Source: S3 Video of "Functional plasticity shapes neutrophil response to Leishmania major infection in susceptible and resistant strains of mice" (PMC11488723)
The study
The authors compare how neutrophils from two mouse strains, BALB/c and C57BL/6, respond to Leishmania parasites, looking at uptake of parasites and release of extracellular DNA traps (NETs), in culture and in living skin.

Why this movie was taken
It is intravital confocal imaging of the ear skin of a live, anaesthetised mouse. About 10 µl of RFP-expressing Leishmania amazonensis (10^7 per ml) was injected into the dermis to make a small focal infection. Anti-Ly6G antibody (BV421) was injected i.v. 1 h later, and Sytox Green i.v. 2 h after the parasites, just before imaging. Blue: Ly6G, neutrophils. Green: Sytox Green, a nucleic acid stain used here to show DNA outside cells and in dead cells. Red: parasites. Single panel, 20X; the related figure gives one image per minute for 45 min. The file has 40 frames, with no printed clock or scale bar. The caption does not name the mouse strain. The paper does not identify other elongated structures in the field.

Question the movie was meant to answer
How are neutrophils, parasites and Sytox Green signal distributed at the injection site, and do these change over time?

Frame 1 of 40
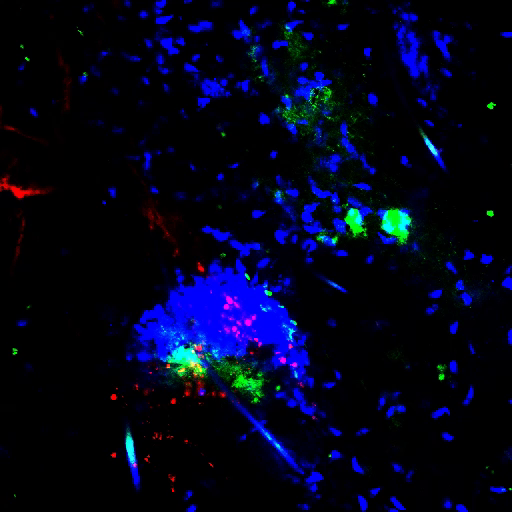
Neutrophils have already massed at the injection site, about two hours after the parasites entered the dermis. In injured or infected skin, they normally leave small venules, crawl through the matrix and swarm toward damage and microbial cues, with dying neutrophils helping to recruit more through relayed signals such as LTB4. They can engulf *Leishmania* or release chromatin as NETs. The movie asks where these cells, the parasites and exposed DNA lie, and whether that changes.

Ly6G-positive cells form a cluster so packed that single cells cannot be resolved, while many separate, often elongated neutrophils populate the surrounding dermis, consistent with ongoing recruitment. Some RFP parasites overlap the cluster, probably engulfed or trapped, though overlap alone cannot prove uptake. Others lie free of Ly6G signal just beyond one margin, so containment looks incomplete.

Sytox Green is concentrated at that parasite-facing margin, partly overlapping both Ly6G and RFP, so cells have died or released DNA there. Two compact masses and a diffuse haze among more distant neutrophils show that DNA exposure is not confined to the cluster. Sytox alone cannot separate NETs from necrotic cells. The straight tapered rods are probably autofluorescent hairs, and the branching fibres in the RFP channel are too large to be single parasites.

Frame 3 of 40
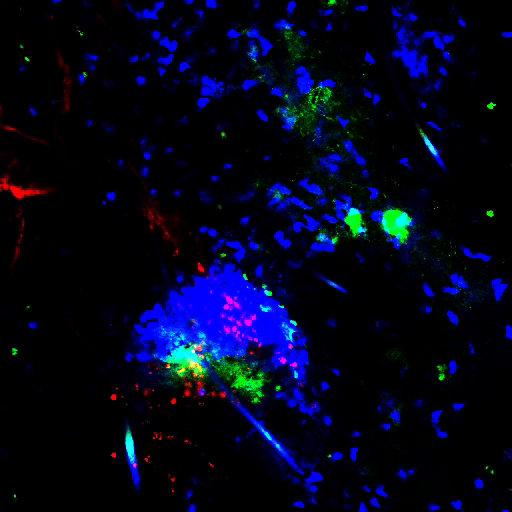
The neutrophils outside the cluster are alive and crawling, while the packed neutrophils hold their ground and more DNA becomes stainable among them. Over about two minutes, single Ly6G-positive cells shift by roughly a body length or more and switch between rounded and stretched shapes, as expected of amoeboid migration driven by actin protrusion at the front and myosin contraction at the rear. The cells between the cluster and the two compact Sytox masses rearrange most. Their paths show no shared direction yet, so this is motility, not proof of net recruitment.

The cluster keeps its outline, so its neutrophils are probably held or arrested there, though crowding could hide movement inside. RFP parasites also hold their positions, even those free of Ly6G signal; they may be lodged in matrix, dead, or inside unlabelled cells such as dermal macrophages.

Sytox-positive area in and beside the cluster grows by about 30%, both at the parasite-facing margin and in nucleus-sized spots along the opposite, convex flank, while the compact masses outside barely change. Cells there may be losing membrane integrity or releasing chromatin now. Dye given just before imaging could also still be soaking into this dense, probably poorly perfused mass.

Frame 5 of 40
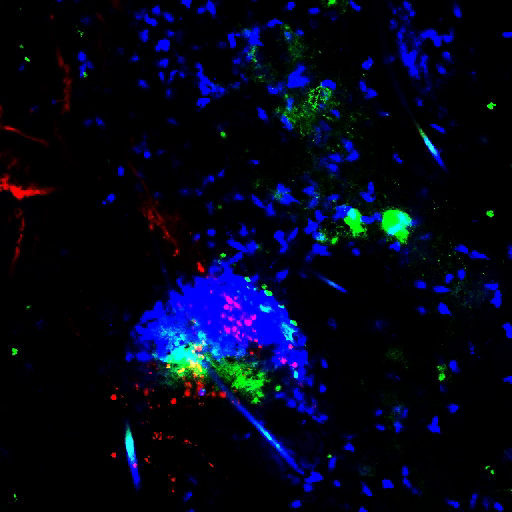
Neutrophils keep patrolling around and across exposed DNA without removing it, while stained DNA goes on spreading inside the cluster. Over these roughly two minutes, Ly6G signal shifts position on the two compact Sytox masses while the masses keep their outlines. At least some of that overlap therefore probably comes from live neutrophils crawling over or beneath the deposits, rather than from the dead cells' own Ly6G; cells at different depths could also appear to overlap. The granular Sytox patch farther from the cluster likewise persists while neighbouring neutrophils rearrange, as expected if the DNA is anchored to matrix or debris.

In the cluster, Sytox-positive area rises by about a quarter. The margin patch reaches farther among Ly6G-positive cells, and spots on the convex flank multiply. Either more cells are becoming permeable or dye is still penetrating; the near-constant deposits outside argue against a general brightening of the stain.

Neutrophils on the cluster edge away from the parasites change shape and position, so arrest is not uniform. They may be joining, leaving or only shuffling; no net gain is evident. RFP parasites stay in place, including those outside the cluster, and no new uptake is clear.

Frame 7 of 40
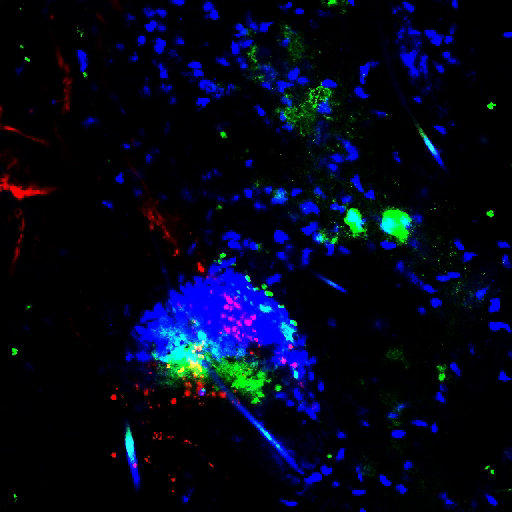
Neutrophils outside the cluster touch and separate within minutes, whereas those in the cluster remain massed and stain increasingly for DNA. Beside the granular Sytox patch, a knot of Ly6G-positive cells breaks into smaller, separate bodies over these two minutes, and a nearby chain of cells also loosens, although cells leaving the focal plane could contribute. In other mouse tissues, small neutrophil swarms often dissolve unless relayed LTB4 and local adhesion sustain them. The cluster, which holds parasites and exposed DNA, probably supplies stronger retention cues, but these frames cannot identify them.

One hazy Ly6G body with faint Sytox overlap, between the cluster and the granular patch, stays in place while its neighbours move and change shape. It could be a dying neutrophil or membrane debris on DNA, or simply overlap in depth. Ly6G signal keeps shifting over the compact Sytox masses, again favouring live visitors.

Sytox-positive area in the cluster grows by about another fifth, and new spots appear at its apex and convex flank. A faint deposit without Ly6G signal, alone in the dermis beyond that flank, also brightens. Continuing cell death or chromatin release would do this, as would slow dye entry. Parasites hold, with no clear uptake or directed influx.

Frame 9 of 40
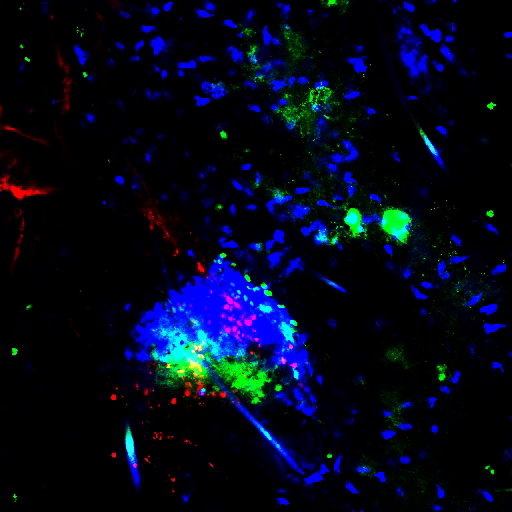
Neutrophils are exchanging places on the exposed DNA, and not all those outside the cluster are equally mobile. Over these two minutes, Ly6G signal grows over the small Sytox deposit beside the smaller compact mass, and a cell comes to lie between the two masses. The hazy body noted earlier does the reverse: its Ly6G signal shrinks while its Sytox holds or rises slightly. A live neutrophil may have crawled off DNA already there, or a dying cell may be shedding membrane; so small a Sytox rise is not evidence of fresh NET release.

Below the granular patch, a hooked Ly6G body, one cell or several touching, holds its place and shape while its neighbours move. It may be adherent to a fibre or debris, so pausing is not exclusive to the cluster. Cells between the cluster and the masses rearrange without a shared heading.

The larger change is inside the cluster, where Sytox-positive area grows by nearly a fifth. About a quarter of its Ly6G-positive area now overlaps Sytox, against a tenth at the start, so neutrophils themselves may be dying or lying among DNA from dying neighbours. Dye still entering remains possible. Parasites stay in place, with no clear net recruitment or new uptake.

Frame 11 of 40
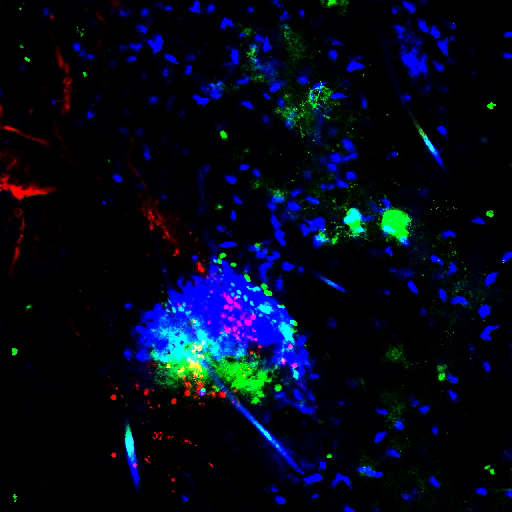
Live neutrophils continue to trade places on exposed DNA in the dermis, whose main deposits stay fixed, while stained DNA spreads through the cluster. On the larger compact mass, Ly6G overlap spreads and then shrinks toward the lower edge; on the smaller mass it expands. Because those Sytox outlines barely change, cells moving over the DNA or through the focal plane explain this better than fresh release. Ly6G signal also enters the lattice-like part of the granular patch, where neutrophils may be probing chromatin.

The hooked body below the patch now resolves into distinct cells still lying close together, so several neutrophils were touching there, and its stillness is weak evidence for a single arrested cell.

Between the masses and the cluster, several neutrophils line up in a short file. They could be following a matrix fibre or a shared cue, but one brief alignment does not show directed influx.

The cluster's thin flank loosens slightly, through departure or focus change. Sytox-positive area grows by about a sixth, with fresh spots at the apex and both upper flanks. Such scattered, nucleus-sized spots fit individual cells becoming permeable, though gradual dye arrival would look similar. The parasites hold position.

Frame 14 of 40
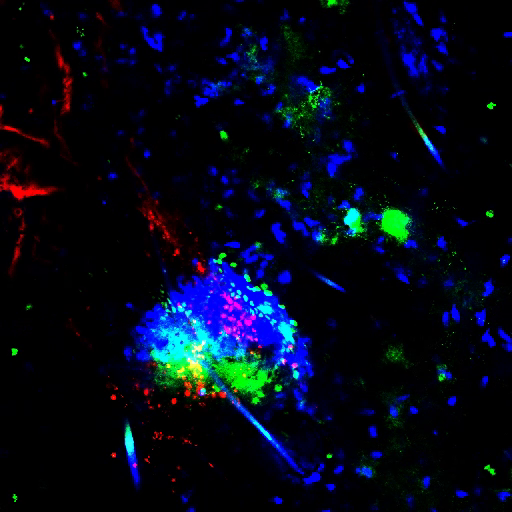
Exposed DNA outlasts the neutrophils that visit it, and in the cluster it now starts to overlap the parasites. On the larger compact mass, the Ly6G overlap at the lower edge fades over about three minutes while the Sytox body stays intact, so live cells probably crawled off or left the focal plane. The smaller mass differs: its upper overlap has persisted, and may be Ly6G on dead cells or a neutrophil held there. At the hazy body, Ly6G dips and then partly returns over steady Sytox, which favours passing neutrophils over membrane shedding.

The short file near the cluster has broken up into more compact cells, weakening the idea of sustained directed traffic. Below the granular patch, a neutrophil crawls up and joins the cells that had formed the hook, making a branched knot, perhaps through local attraction or chance contact. Others now flank the lattice, which persists.

The cluster's thin flank loosens further. Sytox-positive area grows by nearly a fifth and begins to cover RFP parasites in the cluster's centre, which have not moved. DNA exposed around trapped parasites, or dying neutrophils carrying them, could produce this; overlap in depth could too. Rows of spots now mark both upper flanks.

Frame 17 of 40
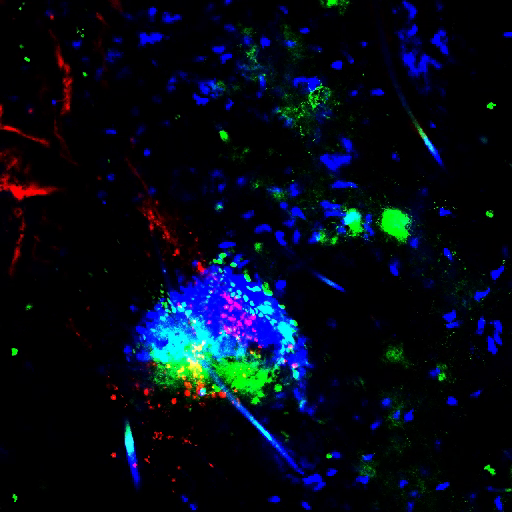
Small neutrophil gatherings can last several minutes away from the main cluster. The knot below the granular patch, which formed by the last note, stays in place and draws into a more compact shape, so chance contact alone now seems less likely. Mutual attraction, adhesion or a local obstacle could hold it, but it gains no obvious recruits and may not grow into a swarm.

At the lattice, Ly6G-positive cells stretch into an arch along one edge without altering the Sytox pattern. Neutrophils also regroup around the smaller compact mass: one elongates above it, others gather at its flank, and its upper overlap persists. At the hazy body, Ly6G dips again over steady Sytox, and cells shift off faint deposits in the dermis beyond the cluster, strengthening the case for passing neutrophils rather than membrane loss.

The main cluster keeps its place but not its staining. Sytox-positive area rises by about 14%, overlapping roughly two-fifths of the Ly6G-positive area and more of the stationary central parasites. The isolated deposit beyond the convex flank brightens with little Ly6G on it, so DNA can become stainable without a visible neutrophil arriving. Whether this is new exposure or slow dye entry stays open. No uptake or net influx is clear.

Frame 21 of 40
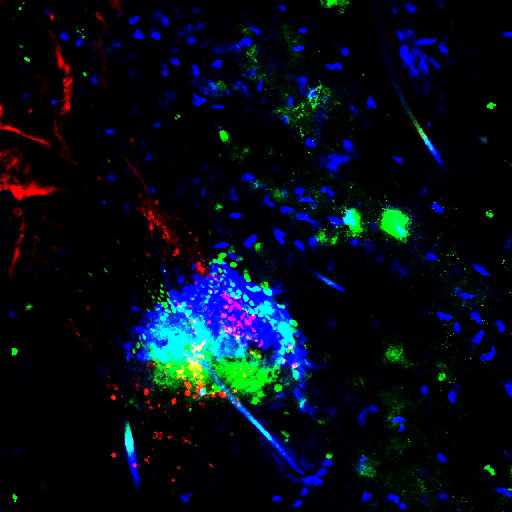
Individual neutrophils are now caught moving onto and into exposed DNA, the most direct sign so far that they visit deposits already there. A Ly6G-positive cell beside the larger compact mass reaches its lower edge over these roughly four minutes, and overlap grows there while the Sytox body stays intact. At the lattice, the Ly6G arch disappears and a compact crescent appears inside the ring, whose outline becomes less open. The cell may be squeezing through the chromatin and deforming it, although a small focus shift at that moment could look similar; uptake of DNA is not shown.

The knot below the lattice still holds but shrinks. An arm reaching up from it gives way to a separate cell, so this gathering exchanges or loses members rather than growing into a swarm. Ly6G leaves the small deposit beside the smaller mass, whose upper overlap persists and now looks more like a held or dead cell.

In the cluster, stained DNA reaches about half the Ly6G-positive area and a third of the central parasite area. On one upper flank, close-set nucleus-sized spots with little Ly6G light up progressively outward from the cluster. Resident or epithelial cells there may be losing membrane integrity in turn, or dye may be diffusing outward to cells already dead. No net influx is evident.

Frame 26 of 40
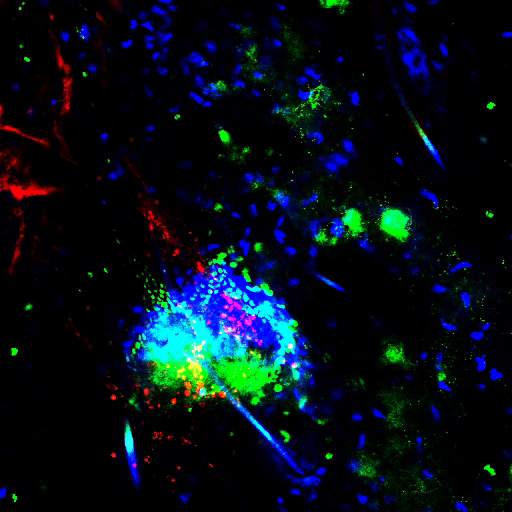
Neutrophils can stay on exposed DNA for many minutes and then leave it intact. The Ly6G overlap on top of the smaller compact mass, which I had come to read as a held or dead cell, fades strongly over these five minutes while the Sytox body remains, so a live, slow visitor now fits better. A rounded neutrophil then settles between that mass and its small neighbouring deposit. On the larger mass, overlap does not vanish but travels from the lower edge through the middle to the opposite side, as a cell crossing it would.

At the lattice, the Ly6G crescent brightens briefly, then dims within about two minutes, and the ring looks open again. That favours a cell passing through or out of focus over lasting remodelling or removal of the chromatin. The knot below it persists, loosely packed.

On the cluster's upper flanks, nucleus-sized Sytox spots keep multiplying outward. They brighten even while the focal plane drifts partly back, so a depth shift does not explain them. More cells are probably becoming permeable, or dye is reaching cells already dead. Sytox now overlaps about half of the central parasite area, though the parasites themselves stay put, without clear new uptake.

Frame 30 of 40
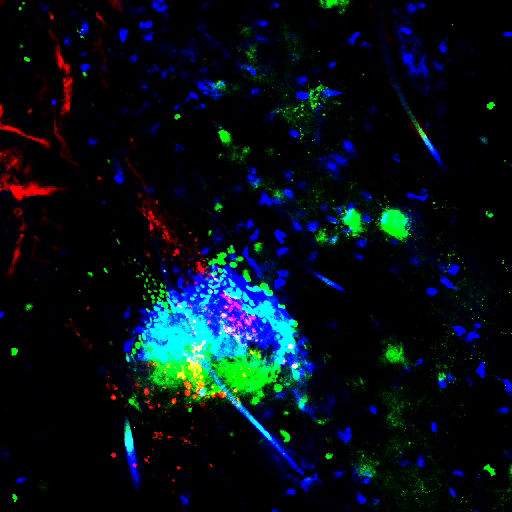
Neutrophils keep probing old DNA, and one now makes a clear approach to it. Over about four minutes, a Ly6G-positive cell beside the lattice closes the gap, stretches and touches its edge with a tapered rear trailing, as expected of a polarised crawler. The lattice dims a little with focal drift but keeps its pattern, and another cell still abuts its opposite side. DNA-bound proteins or local chemoattractants could draw such cells, but one approach is not proof of attraction. A cell at the patch's lower fringe crawls sideways instead, while the knot below persists.

The rounded neutrophil I said had settled by the smaller mass was only pausing, or was several cells: its signal shrinks and splits, and some ends up over the small deposit. Ly6G strengthens again on both compact masses, supporting repeated visits. Others line up beneath the hazy body, then flank it.

One cell elongates against the cluster's margin, but its entry is not shown. Sytox spots on the upper flanks keep increasing, and stained area in the cluster grows by almost a tenth, now covering nearly two-thirds of the central parasite area. The spread has slowed but continues. Ongoing death fits this, although late dye entry is not excluded. The parasites hold their positions.

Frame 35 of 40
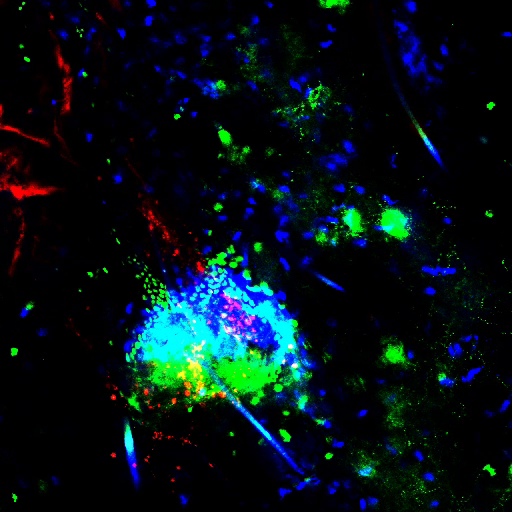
Neutrophils can cross an exposed DNA deposit within minutes without dispersing it. Ly6G overlap appears near the middle of the larger compact mass, spreads toward the side facing its smaller neighbour, then shrinks to a lower patch over about three minutes. The Sytox body keeps its outline, so this is probably a live cell crawling over or under it rather than fresh chromatin release. At the isolated, fuzzier deposit on the cluster's far flank, a thin neutrophil closes a short gap and becomes compact beside the edge, perhaps pausing to probe it. That deposit has itself brightened, so not all DNA outside the cluster is a fixed relic.

The cell that touched the lattice lies over one half of the ring for about two minutes and is then gone, leaving the pattern intact. The knot below persists. Farther out, neutrophils join into a bar that holds for about two minutes, while others rearrange into an open ring, so local contacts form away from the dense deposits too.

The cell elongated at the cluster's margin breaks up as Ly6G spreads over Sytox spots there, as if it joined the edge, though the focal plane also shifts and entry is not shown. The parasites hold. Sytox now overlaps about 70% of the cluster's Ly6G-positive area and keeps extending over its centre, so the exposed-DNA front is still advancing.

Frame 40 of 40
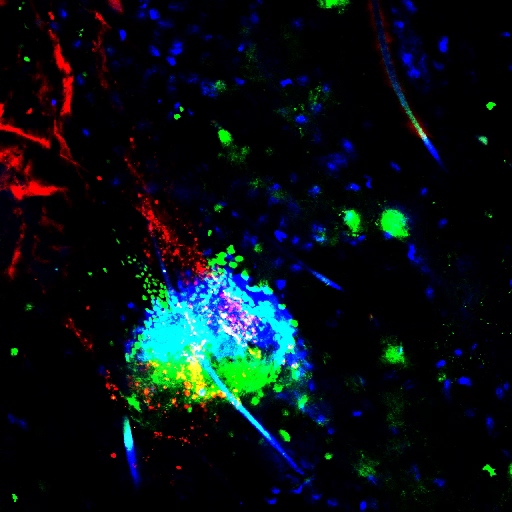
Live neutrophils keep working through exposed DNA to the end. Over about four minutes, a Ly6G-positive body appears at the lattice's lower fringe and shifts inward beneath the ring, while another lies within the ring. Ly6G overlap on the larger compact mass thins but gathers on the small deposit beside the smaller one, again without dispersing the DNA. The neutrophil beside the isolated deposit comes to overlap its edge. Away from these deposits, the neutrophil bar bends and the open ring breaks into separate cells, so those contacts were transient.

In the last two minutes, RFP signal abruptly rises along the cluster's upper flank and in the distant fibres, a hair comes into fuller view, and the lattice dims. A depth shift explains these together better than parasite influx or DNA clearance. Sytox spots on the upper flanks stay bright through it, so their gradual appearance earlier was not just depth.

Over the movie, mobile neutrophils surround a persistent, RFP-containing cluster whose Sytox overlap grew from about a tenth to three-quarters of its Ly6G-positive area. Exposed DNA therefore became stainable progressively there, while the two compact masses outside stayed nearly constant. Ongoing neutrophil death or NET release is likely, but slow dye entry is not excluded, and parasite uptake is not demonstrated.

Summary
Neutrophils form a dense, persistent cluster around many of the injected parasites, while others crawl through the surrounding dermis. About two hours after infection (0 min, frame 1), Sytox already marked DNA at the cluster's parasite-facing margin, in spots along its convex flank and in separate deposits. Throughout, single neutrophils shifted within minutes, formed brief contacts and visited compact DNA masses without dispersing them; one small knot lasted to the end.

The main change was inside the cluster. Sytox-positive area grew steadily, about 6.5-fold, and its overlap rose from a tenth of the Ly6G-positive area (0 min) to about a third by 13 min and three-quarters by 39 min. Nucleus-sized spots multiplied on the upper flanks, and Sytox came to cover most of the central parasite area although the parasites had not moved. Depth does not explain this: at 13 and 37 min the distant lattice and RFP fibres were equally bright, yet stained area in the cluster had doubled. More cells probably lost membrane integrity or released chromatin, but dye given just before imaging may also have soaked in slowly. Outside, Ly6G signal thinned, partly through focal drift and perhaps through departure or label loss. The late RFP rise looks optical.

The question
The movie answers this partly. Distribution is clear: neutrophils concentrate around some parasites, others lie beyond the Ly6G-rich area, and Sytox overlaps both at the cluster's margin and marks separate dermal deposits (frame 1). Change is also clear for Sytox, which expands through the cluster in frames 7, 14, 26 and 40, while the two compact masses persist. A fainter isolated deposit also brightens, mostly without Ly6G on it. Neutrophils outside rearrange continually and their signal thins by frame 40; parasites show little convincing movement. The cause is unresolved: Sytox cannot separate NETs from other dead cells, dye entry is not excluded, and overlap does not prove uptake. Without strain names, no comparison is possible.

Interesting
1. Sytox spreads inside the cluster and over its parasites while the compact masses keep their size. Death may propagate among packed neutrophils; I am confident of the spread, unsure of the cause. In mouse ears injected with alum, neutrophil death and NETs appear within two hours (PMC5604741), so the timing is plausible. Giving Sytox earlier, imaging z-stacks, and staining citrullinated histone and elastase would separate dye entry, NETs and other death.

2. Nucleus-sized Sytox spots appear on the upper flanks in tight groups, some with little Ly6G signal. On one flank they light up in order outward from the cluster, each brightening over roughly ten minutes. They could be dying resident cells, perhaps epithelial cells near a hair follicle, neutrophils that lost surface Ly6G, or dead cells reached late by dye. Keratinocyte or stromal reporters and saline-injected controls would help.

3. Neutrophils repeatedly visit the compact DNA masses and leave them intact. Visits are likely, but attraction is a guess, since crowding would also cause encounters. Three-dimensional tracking against randomised deposit positions, with DNase or LTB4-receptor blockade, would test it.

